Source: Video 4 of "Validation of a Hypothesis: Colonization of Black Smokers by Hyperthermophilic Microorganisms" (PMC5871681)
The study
The authors mix living heat-loving Archaea with ground material from a real black smoker (a deep-sea hydrothermal vent chimney) or with lava, and film at high temperature by light microscopy how the cells behave around these solids.

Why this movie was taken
It shows Methanocaldococcus villosus with black smoker particles, in a sealed-end glass capillary (inner height 100 µm) that here was deliberately not sealed completely, so that some medium evaporates and a fluid current arises. For this species, recordings were made at its growth temperature, 80 °C. Single greyscale view, no fluorescent marker or label. In the binding movies the focus is close to the bottom of the capillary; particles suitable for study were about 3 to 20 µm. Final magnification was 400-fold, and this movie is a section of the screen with a further two-fold enlargement. No scale bar or clock is printed, and the frame interval is not stated; many frames in the file are repeats.

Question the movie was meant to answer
How do the cells behave in relation to a particle when the medium is flowing, and does the current make a difference?

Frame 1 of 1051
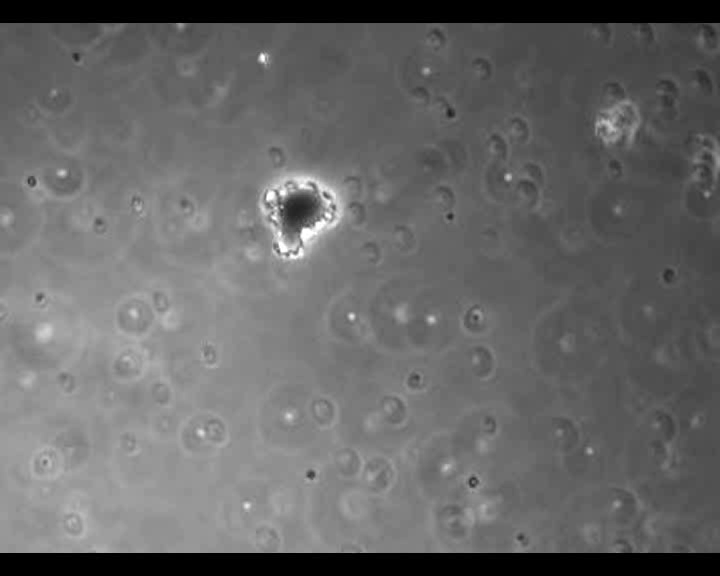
Methanocaldococcus villosus is a roughly one-micrometre coccus that makes methane from H2 and CO2 at about 80 °C. Other work shows that it carries dozens of archaella, rotary filaments driven by ATP. They make it one of the fastest swimmers known for its size, and they also stick to surfaces and link cells together. At a vent, such a cell has to stay in the narrow warm zone where reduced gas meets seawater. The chimney wall offers a foothold there, and flowing fluid can carry detached cells away. The experiment sets mineral, swimming cells and a current against each other, asking whether cells approach, touch, hold or leave the particle, and whether flow sweeps them past or off it.

At the start, many cells are suspended singly through the depth of the capillary: a few are compact dark dots near the focal plane, while others spread into rings or bright spots because they lie above or below it. One dense, irregular chimney particle lies among them, with a paler clump further off. Small beads line the particle's edge and may be cells already attached, but mineral grains in its bright phase halo could look the same. Several cells sit close by without clear contact. A single frame cannot show swimming, drift or binding.

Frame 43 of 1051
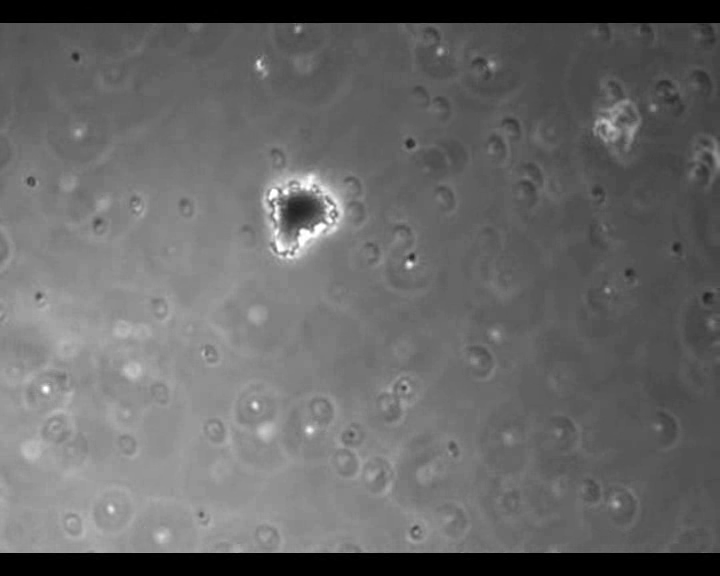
The current, not swimming, governs where most of the free cells go over this interval. Below the particle, cells at different depths travel the same diagonal path, with none clearly turning or heading upstream. Several strongly defocused cells go about twice as far as a darker cell nearer focus, as expected for flow that is slowed by friction at the glass and quickens away from it. A cell near a surface is therefore pushed less and should have longer to make contact.

Not everything in the first frame was freely suspended, as I had said: many rings, including those beside the particle, and several focused dots stay put. The dots are probably cells held on the bottom glass, the rings cells or debris on another surface.

The chimney particle also resists the flow, though its beaded edge changes shape by the end, perhaps by rocking. A bright body now overlaps its upstream edge, having apparently drifted in; whether it is bound or just passing over is still open.

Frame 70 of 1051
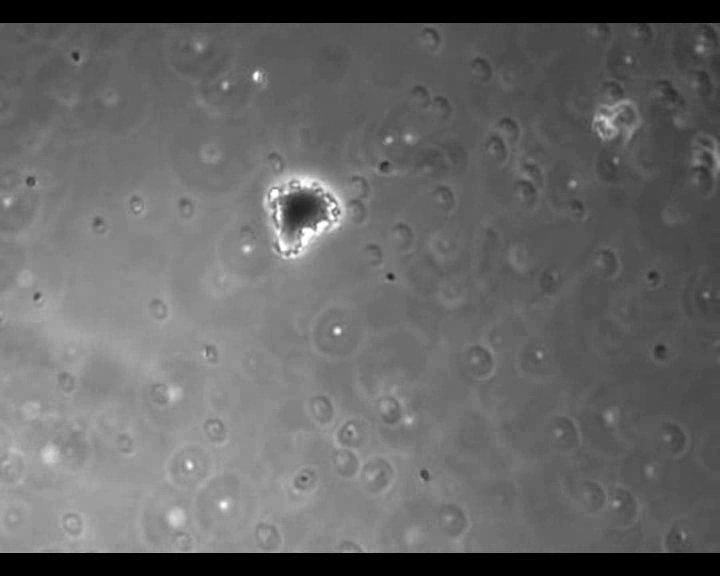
The current carries a cell across the chimney particle without the cell being held. The bright body that overlapped the upstream edge has left it, and a similar body emerges on the downstream side and drifts clear. Its net shift matches that of free, strongly defocused cells, so it is probably the same cell passing well above the mineral, too high and too briefly for its archaella to catch hold. The particle keeps its altered outline after this cell has gone, and by now it has shifted by about a quarter of a cell width relative to dots fixed on the glass, slightly against the current. It is probably rocking on a loose footing. The beads move with it and withstand this flow, though that still does not tell attached cells from mineral grains.

Shear now shows more strongly. Dark cells nearer focus cover only about a third of the distance of the bright ones, and none visibly swims across or against the stream. One such slow cell is drifting toward the particle's upstream side, still without touching. At this depth and speed it has a better chance of contact.

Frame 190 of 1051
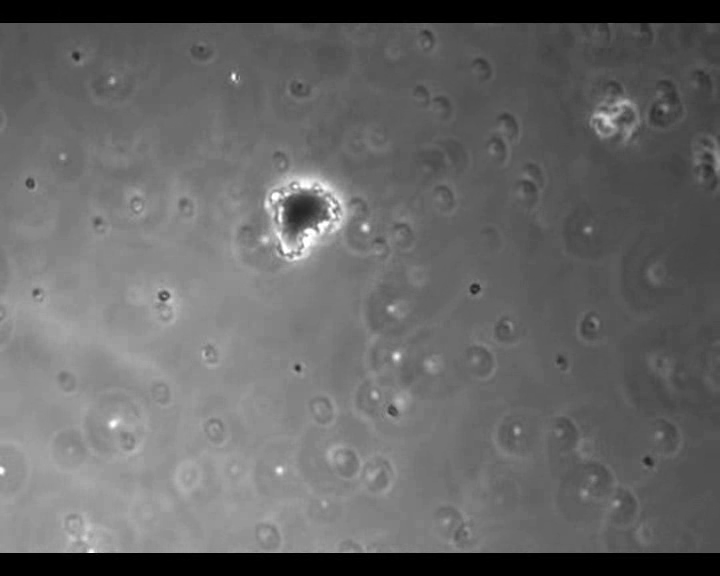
A drifting cell meets one already held beside the chimney particle, and the hold gives way. The slow dark cell I had been following comes up to one of two rings anchored next to the mineral's upstream flank. As they overlap, that ring disappears and two compact bodies separate. One hops briefly up-current, is then swept over the mineral and probably emerges downstream. The other stays beside the remaining ring, almost still, and later creeps into the beaded rim, where it can no longer be told apart. A held cell has probably been dislodged by the contact, though which of the two stayed is unclear. Capture by the mineral is plausible, not shown.

Part of that slowness is shared. Midway, the current almost stops for every free cell for about 16 frames, then returns at full pace. During this lull a compact cell well upstream moves up-current by about two cell widths while its neighbours barely move, so its archaella are probably driving it.

Most other anchored cells and rim beads persist as cells stream over them. None visibly swims upstream to reach the particle.

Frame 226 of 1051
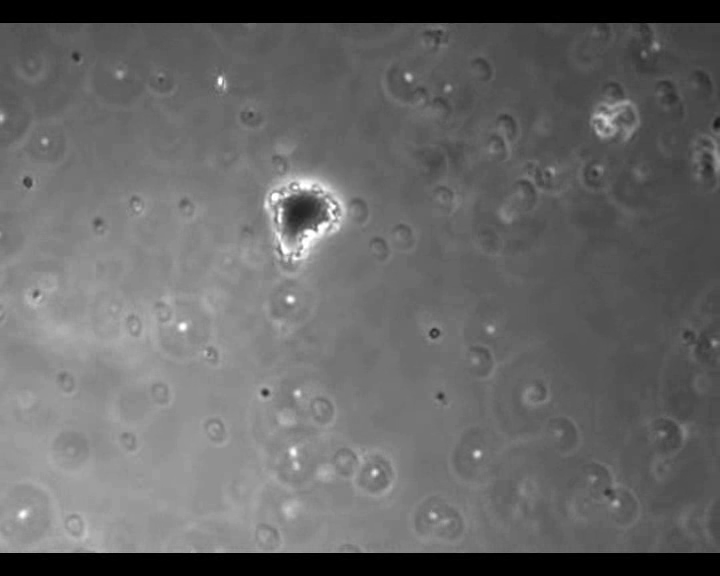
A cell carried by the current comes to rest on a surface other than the mineral. It is probably the dark body that was swept over the particle after the encounter at its upstream flank. Downstream it drifts past an anchored ring, then stops about midway through the interval. Within about four frames the compact dot turns into a pale ring, in a place where none was present before, and it stays there while more defocused cells stream past. Archaella have probably caught on the glass. The change from dot to ring fits a slight change of depth and strengthens the view that the stationary rings are attached cells. If its identity is right, a cell that parted from the mineral's side has settled again within a short drift.

The mineral gains no clear recruit. The bright cell beside it slides past and moves off downstream, travelling about twice as far as a dark cell nearer focus. A faint round body has since appeared at the particle's downstream tip. It could be a cell held in the sheltered wake or one passing overhead. The other beads persist, and no cell visibly swims upstream.

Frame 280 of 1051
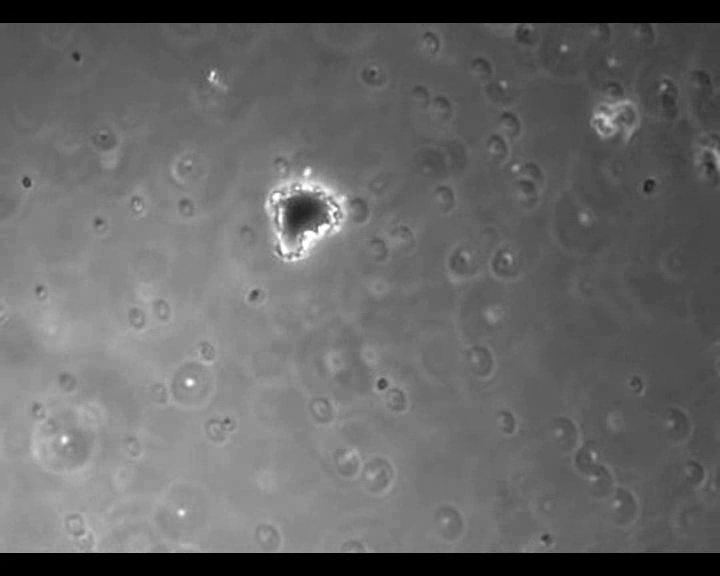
The current removes the possible recruit from the mineral's downstream tip. The faint body I had considered sheltered there is a cell: it emerges as a compact dark body, separates within the first part of the interval and keeps drifting away. It moves only about a quarter to a third as fast as the fastest bright cells, roughly like other slow dark cells, so it probably travels near the glass. It could be the cell that crept into the upstream rim earlier, having needed this long to cross, which would weaken the case for capture. It lingers briefly beside the particle, partly because the whole current slackens for a moment, and then moves about half as fast again, as expected on leaving a sheltered wake. Whether it had briefly gripped the mineral or only slid around it cannot be told.

Two bright cells, carried by the faster stream, have meanwhile just reached the upstream edge and a corner of the particle; neither shows an arrest yet. Most rim beads and the rings on the glass persist, some rings wobbling slightly, as tethered cells might. Closeness to the mineral does not ensure attachment; a firm hold probably needs archaella to make contact.

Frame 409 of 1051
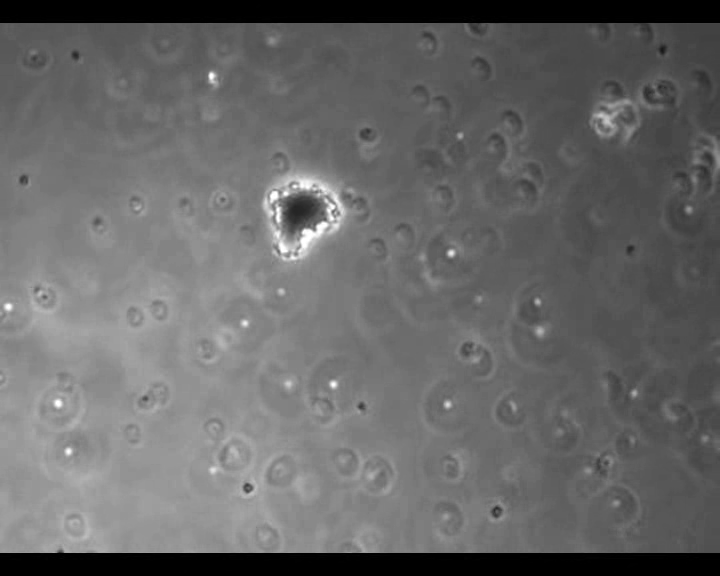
The faster, higher stream keeps carrying cells past the mineral without capture. The two bright cells that had just reached its edge and corner do not stay: both clear the downstream side early on, and a later bright pair slips past the opposite corner in the same way. Their near-constant pace argues against even brief gripping.

Nearer the glass, a slow dark cell passes just beside the upstream flank and keeps going. Another has just drifted up to the far corner, where a long-standing ring sits; contact remains open. Rim beads and most rings still hold.

Downstream, one pale ring may be an exception to passive drift. It first shifts across the current while the dark cell beside it follows the flow, then nearly pauses before overlapping cells hide its fate. In other work this genus zigzags slowly near surfaces, so this may be a cell exploring the glass with its archaella, though a loosely tethered or swapped cell could look similar.

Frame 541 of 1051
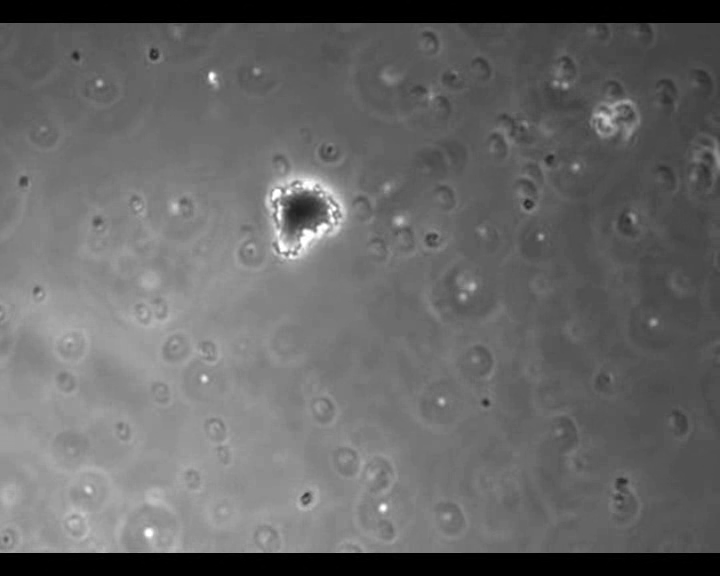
The current takes the two best-placed cells past the chimney particle without lasting capture. The dark cell that had reached the far corner seems to cross the mineral and emerge beyond its downstream tip at nearly its approach speed. A second dark cell reaches the upstream edge, disappears into the rim, and probably reappears by the tip at the end, having averaged only slightly less than its earlier pace. Both most likely passed over the mineral, so vanishing at the rim is weak evidence for binding, including for the possible capture I raised earlier. A third dark cell is now closing on that edge.

Over the glass, a dark, elongated body, perhaps two joined cells, crosses a pair of stationary rings with little slowing. The rings and most rim beads hold.

Downstream of the mineral, one dark cell seems to follow a shallower path than its neighbours. Archaella-driven swimming could be adding to its drift, though it crosses a ring and may have been confused with another cell.

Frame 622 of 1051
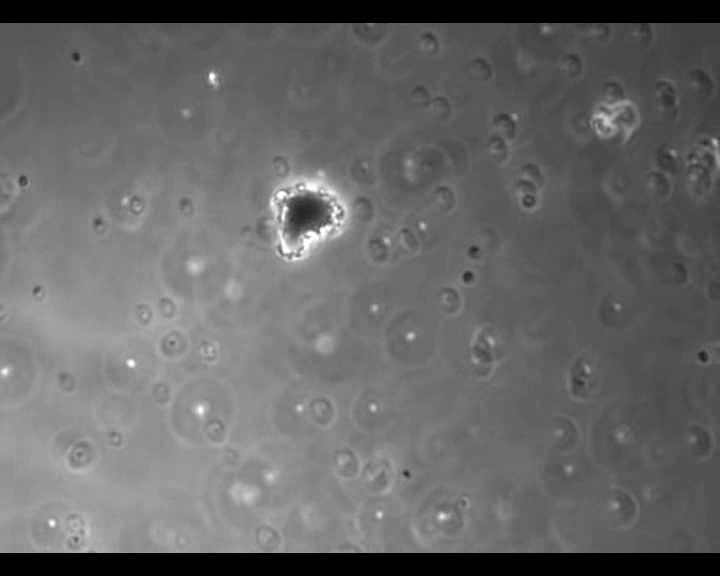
The current seems to carry the third dark cell past the chimney particle as well. This cell reached the upstream rim and disappeared into it. By the end, a dark body has appeared on the opposite flank, about where unhindered drift would put it: its net shift nearly equals that of a free dark cell over the glass. If it is the same cell, its archaella did not hold it for any appreciable time. The ring that had just emerged by the mineral's tip also drifts steadily away, which supports passage over binding.

Well to one side of the mineral, a compact dark cell swims. In about 20 frames it moves some five cell widths straight across the current, while cells beside it follow the stream. Flow cannot produce that path, so archaella are very probably driving it. Its image then blurs and brightens and it drifts away with the faster cells, so it has probably left the slow layer near the glass. A cell can therefore cross this stream under its own power and still end up being carried off.

The focused dots, most rings and the rim beads hold on, so this shear does not strip established attachments.

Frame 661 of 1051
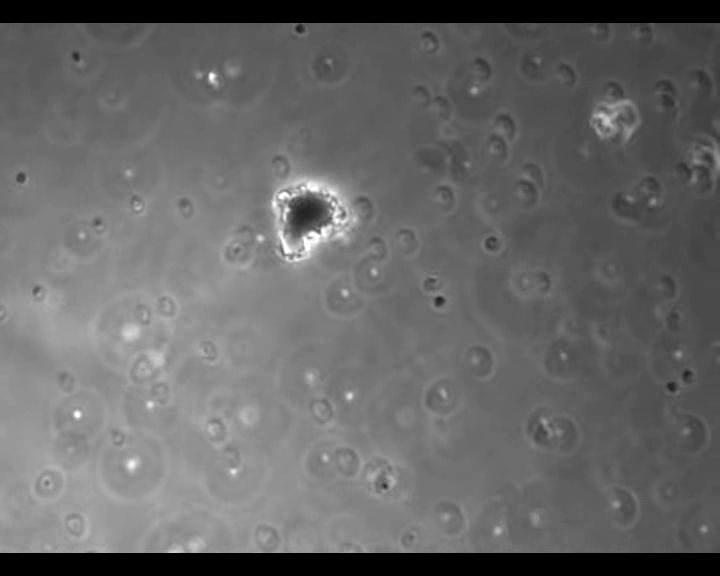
The current carries cells freely for the first half, then falls away within a few frames and almost dies out, and cells at different depths stall together. That shared stop marks a lull in flow rather than attachment, since both the bright, defocused cells and the darker, slower ones nearly halt for about the last two fifths of the interval. Their small random jitter goes on undiminished, so the water has stopped, not the recording.

Before the lull, the dark body on the particle's downstream flank drifts clear, so nothing held it firmly to the mineral. A bright cell has meanwhile reached the upstream edge, and a dark cell rests on a ring cluster on the glass. Neither counts as captured while free cells are equally still.

With drift removed, a swimming cell should stand out. None heads for the particle, but in the last few frames one dark cell well upstream is moving away against the direction of the current. Most suspended cells are probably not swimming fast here, though the lull may be too brief to judge. Attached rings and many rim beads persist; whether stalled cells move off when flow returns will test for adhesion.

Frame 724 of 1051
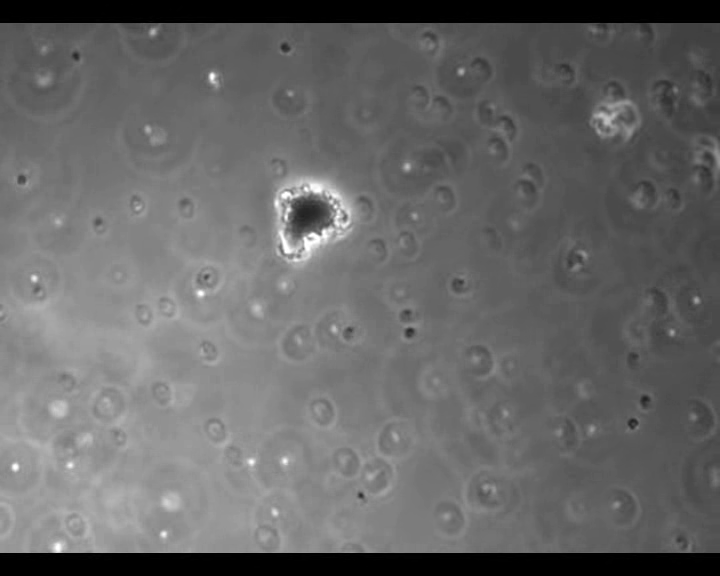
The return of flow gives the adhesion test a negative answer for the stalled cells. The lull ends with a short surge, then the current slackens again. During the surge, the bright cell paused at the chimney particle's upstream edge leaves and most likely crosses the mineral, since a bright body emerges downstream. Dark cells lying over rings on the glass also move off, while the rings stay. Their rest was therefore a pause in flow, not an archaella-mediated hold. Most rim beads and several focused dots withstand the renewed shear.

Two cells clearly swim. Well upstream, a dark cell works its way against and across the current, right through the surge, covering about seven cell widths in some 35 frames while its image flickers between dot and ring. Below the particle, a small body then moves across and against the current toward the mineral's level. It covers about ten cell widths and ends as a sharp dark dot while its neighbours barely move. Drift cannot produce either path, so archaella are very probably driving both. The second approaches the level of the mineral but remains well short of it.

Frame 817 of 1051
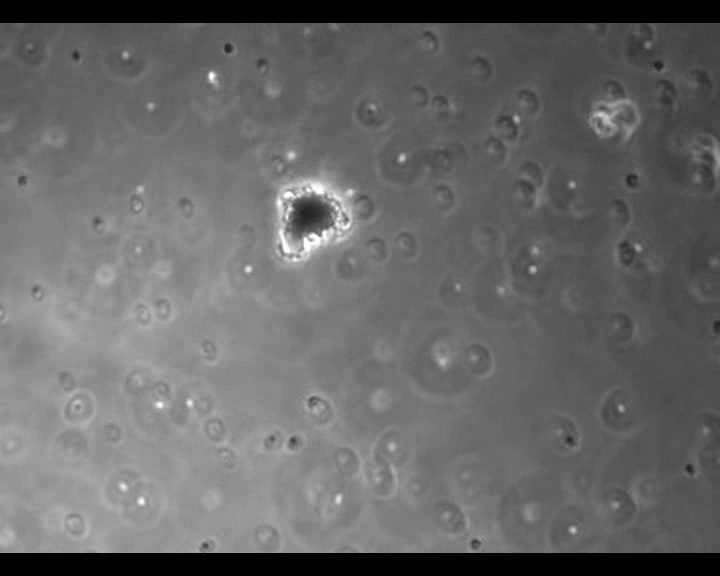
The current recovers after a slack start and resumes its role as the main carrier, and the swimmer below the particle shows what that means for a motile cell. At first it still moves up-current, by about two cell widths. As the flow returns it stops gaining ground, turns with the stream and is carried downstream at the pace of other dark cells, blurring into a ring. Its archaella could outpace the slack current but not the full one, unless it simply stopped swimming.

A bright cell that reaches the particle's upstream edge midway probably crosses the mineral: a similar cell appears beyond the opposite flank with only a modest delay, giving no sign of a firm archaella-mediated hold. Two more bright cells have just arrived, one at the rim and one beside it, too recently to count as bound. Near the glass, a dark, ringed cell passes over a pair of attached rings without slowing, while the pair, several focused dots and most rim beads hold.

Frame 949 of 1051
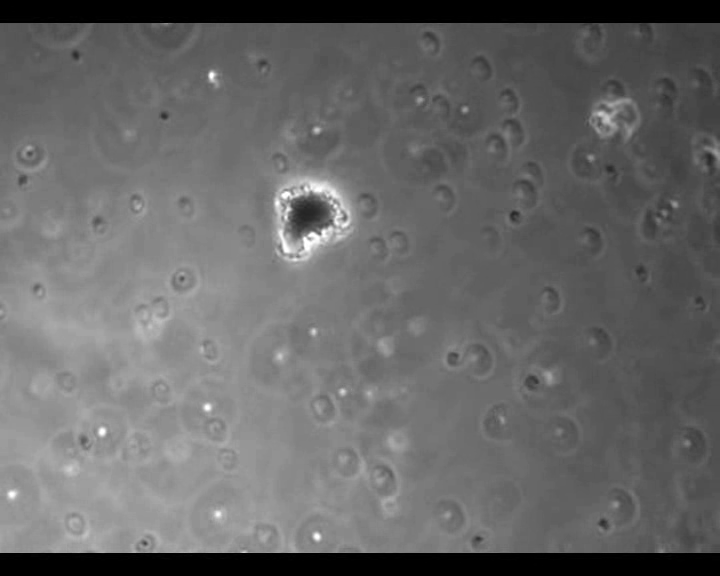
The steady current carries most newcomers past the chimney particle, but one cell reaches the mineral under its own power and may have stayed. A compact dark cell nears the particle from upstream on a zigzag path, repeatedly stepping about a cell width against the stream while neighbours drift smoothly. It touches the flank, moves along the beaded rim for about a dozen frames, then fades among the beads. No matching cell leaves downstream by the end. Archaella-driven searching followed by attachment fits this well, yet the beaded rim hides the outcome, and slipping away out of focus is possible.

The passive cells behave differently. Of the two bright cells that had just arrived, the one beside the rim slides along the upstream flank, while the one at the rim most likely crosses above the mineral; a third follows. A slower, ringed dark cell reaches the upstream edge, is lost briefly, and is probably the cell that emerges on the opposite flank with no clear delay.

Near the glass, another dark cell drifts over an attached ring without stopping. The anchored rings and most rim beads hold.

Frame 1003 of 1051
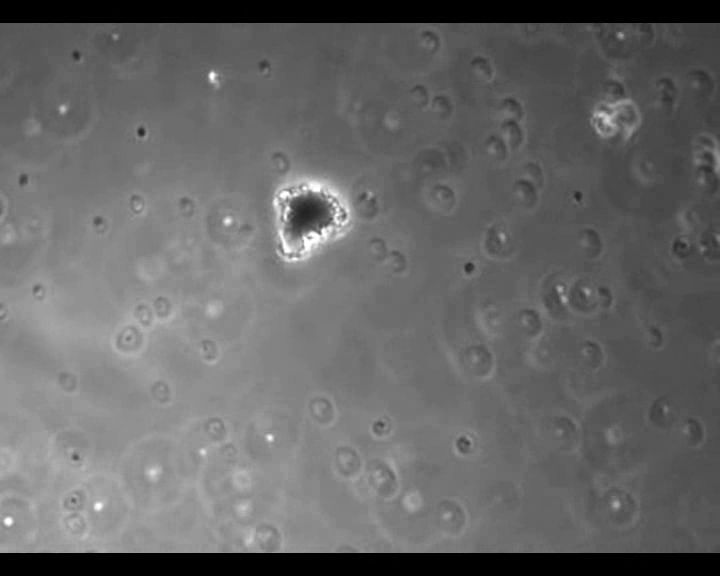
The current first nearly stops, then recovers its drive. During the slack opening, cells at several depths slow together, and none visibly swims to the mineral. Once flow returns, a bright cell slides past the particle's upstream flank at a steady pace, so its archaella gain no evident hold. Another has just reached a ring beside the far corner, too recently to judge.

Two neighbouring rings beside the particle give a clue to attachment: one stays fixed while the other swings about it through roughly 55 degrees at a nearly constant distance of about two cell widths, then holds. The swing is already under way in the slack and continues as flow recovers, so drag alone does not explain its start. This fits a cell on a flexible tether, perhaps archaella linking it to the glass or its partner, with some movement of its own; partial slipping is also possible.

Elsewhere a ringed dark cell passes over an attached pair without stopping, while two compact dots creep slowly downstream, probably close to the glass. A loose group also drifts together, perhaps linked cells. Rim beads and most rings still resist the flow.

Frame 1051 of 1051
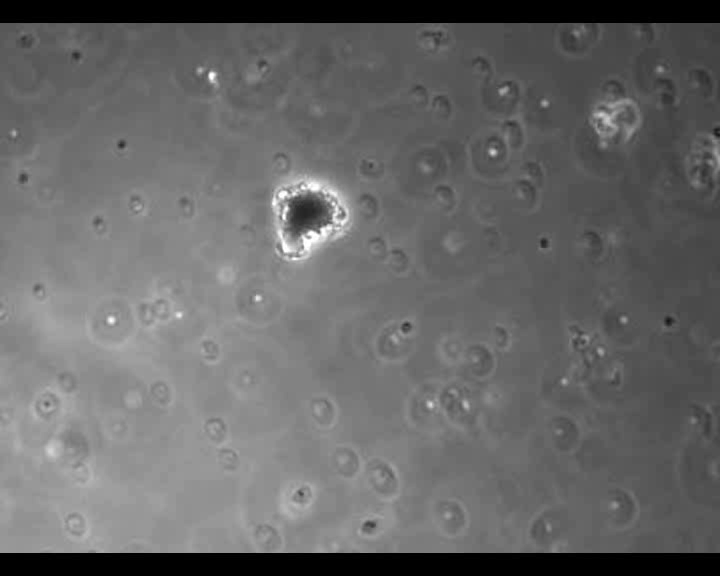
The current runs steadily to the end and still brings the mineral no clear recruit. The bright cell that had reached the ring beside the far corner most likely passes across the particle: a bright cell emerges below it about where the pace of a free bright cell would put it, leaving no time for a hold. A ringed dark cell has just arrived upstream, but its contact is unresolved.

The glass may gain a cell. Downstream of the particle, a compact dark dot creeps across the stream, then nearly stops midway and becomes a pale ring, like the arrest I saw earlier. Archaella probably hold it, though it could be an already tethered cell tilting.

A bright cell and a ringed dark cell pass over attached rings without dislodging them, and most rim beads persist. Overall, most cells pass the mineral without binding, probably because they travel too fast or too high and few of them swim, while most established attachments withstand the flow. The movie cannot show whether still medium would allow more capture.

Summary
*Methanocaldococcus villosus* uses archaella to swim and to adhere. In this movie, the current dominates the movement of most free cells. Times are frame numbers because the real interval is unknown. By 43–70, defocused cells outpace darker cells nearer focus, consistent with flow slowed near glass. At about 93–101 a drifting cell meets a cell held beside the chimney particle; the held ring vanishes, one body creeps into the rim, and the other is swept on and probably arrests on the glass near 209. Many other cells vanish at the rim, but probable matches emerge downstream, so disappearance is not proof of capture.

Flow nearly stops at 121–137, 645–671, 687–730 and 947–969, with a surge at 671–685. Cells at all depths stall together but keep jittering, so these are real pauses. A minority of cells swim, across the stream at 541–563 and against it at 121–133, 659–695 and 677–733. One zigzags onto the particle's flank at 869–905 and is not seen to leave. A second probable arrest on glass occurs near 1027. Most rings and rim beads persist throughout.

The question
The movie answers partly. In flowing medium, the current carries most free cells past the mineral (43–70, 280–541, 817–949). I could confirm no lasting new attachment to it; the best candidate is the zigzagging swimmer that fades into the rim at about 907. The earlier suspect, lost at the rim by 169, may have emerged at the tip from about 221. The lull and surge at 645–685 show most directly that flow matters: cells stop together, then leave together, while attached rings hold. As flow recovers after 733, the tracked swimmer is carried downstream.

The current therefore moves free cells without visibly stripping most attached ones. Whether it reduces binding is unproven, because there is no still-medium comparison within the movie, the lulls are brief, and cell height is uncertain. Rim beads may be bound cells or mineral grains.

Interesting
1. Arrest on glass. Two moving dots become stationary pale rings (about 209 and 1027), perhaps as archaella catch and hold the cells. Confidence is high for the first arrest, moderate for the second, low for mechanism. Faster imaging with focal stacks, comparing archaella-deficient cells or cells with sheared archaella, could test it.

2. A flexible tether. One of two neighbouring rings swings about 55 degrees around its partner, starting in slack water and continuing as flow returns, then holds (949–1003). Archaella may link it to glass or its partner. Confidence is moderate for tethering, low for the link's identity. Controlled flow reversals, then electron microscopy of the same pair, could test it.

3. The mineral shifts. Relative to fixed dots, the particle moves by up to half a cell width by 341, mostly returns by 431, then moves by about one cell width by 820 and partly returns by 1051. The displacement is mainly across and slightly against the current, and it continues through the lulls, so steady drag alone does not explain it. Rim cells may pull it: another movie of this study is captioned as showing this species moving a small particle. Confidence is high for movement, low for cellular force. Tracking it alongside flow speed, with cell-free particles as controls, and staining rim beads for DNA would separate these possibilities.

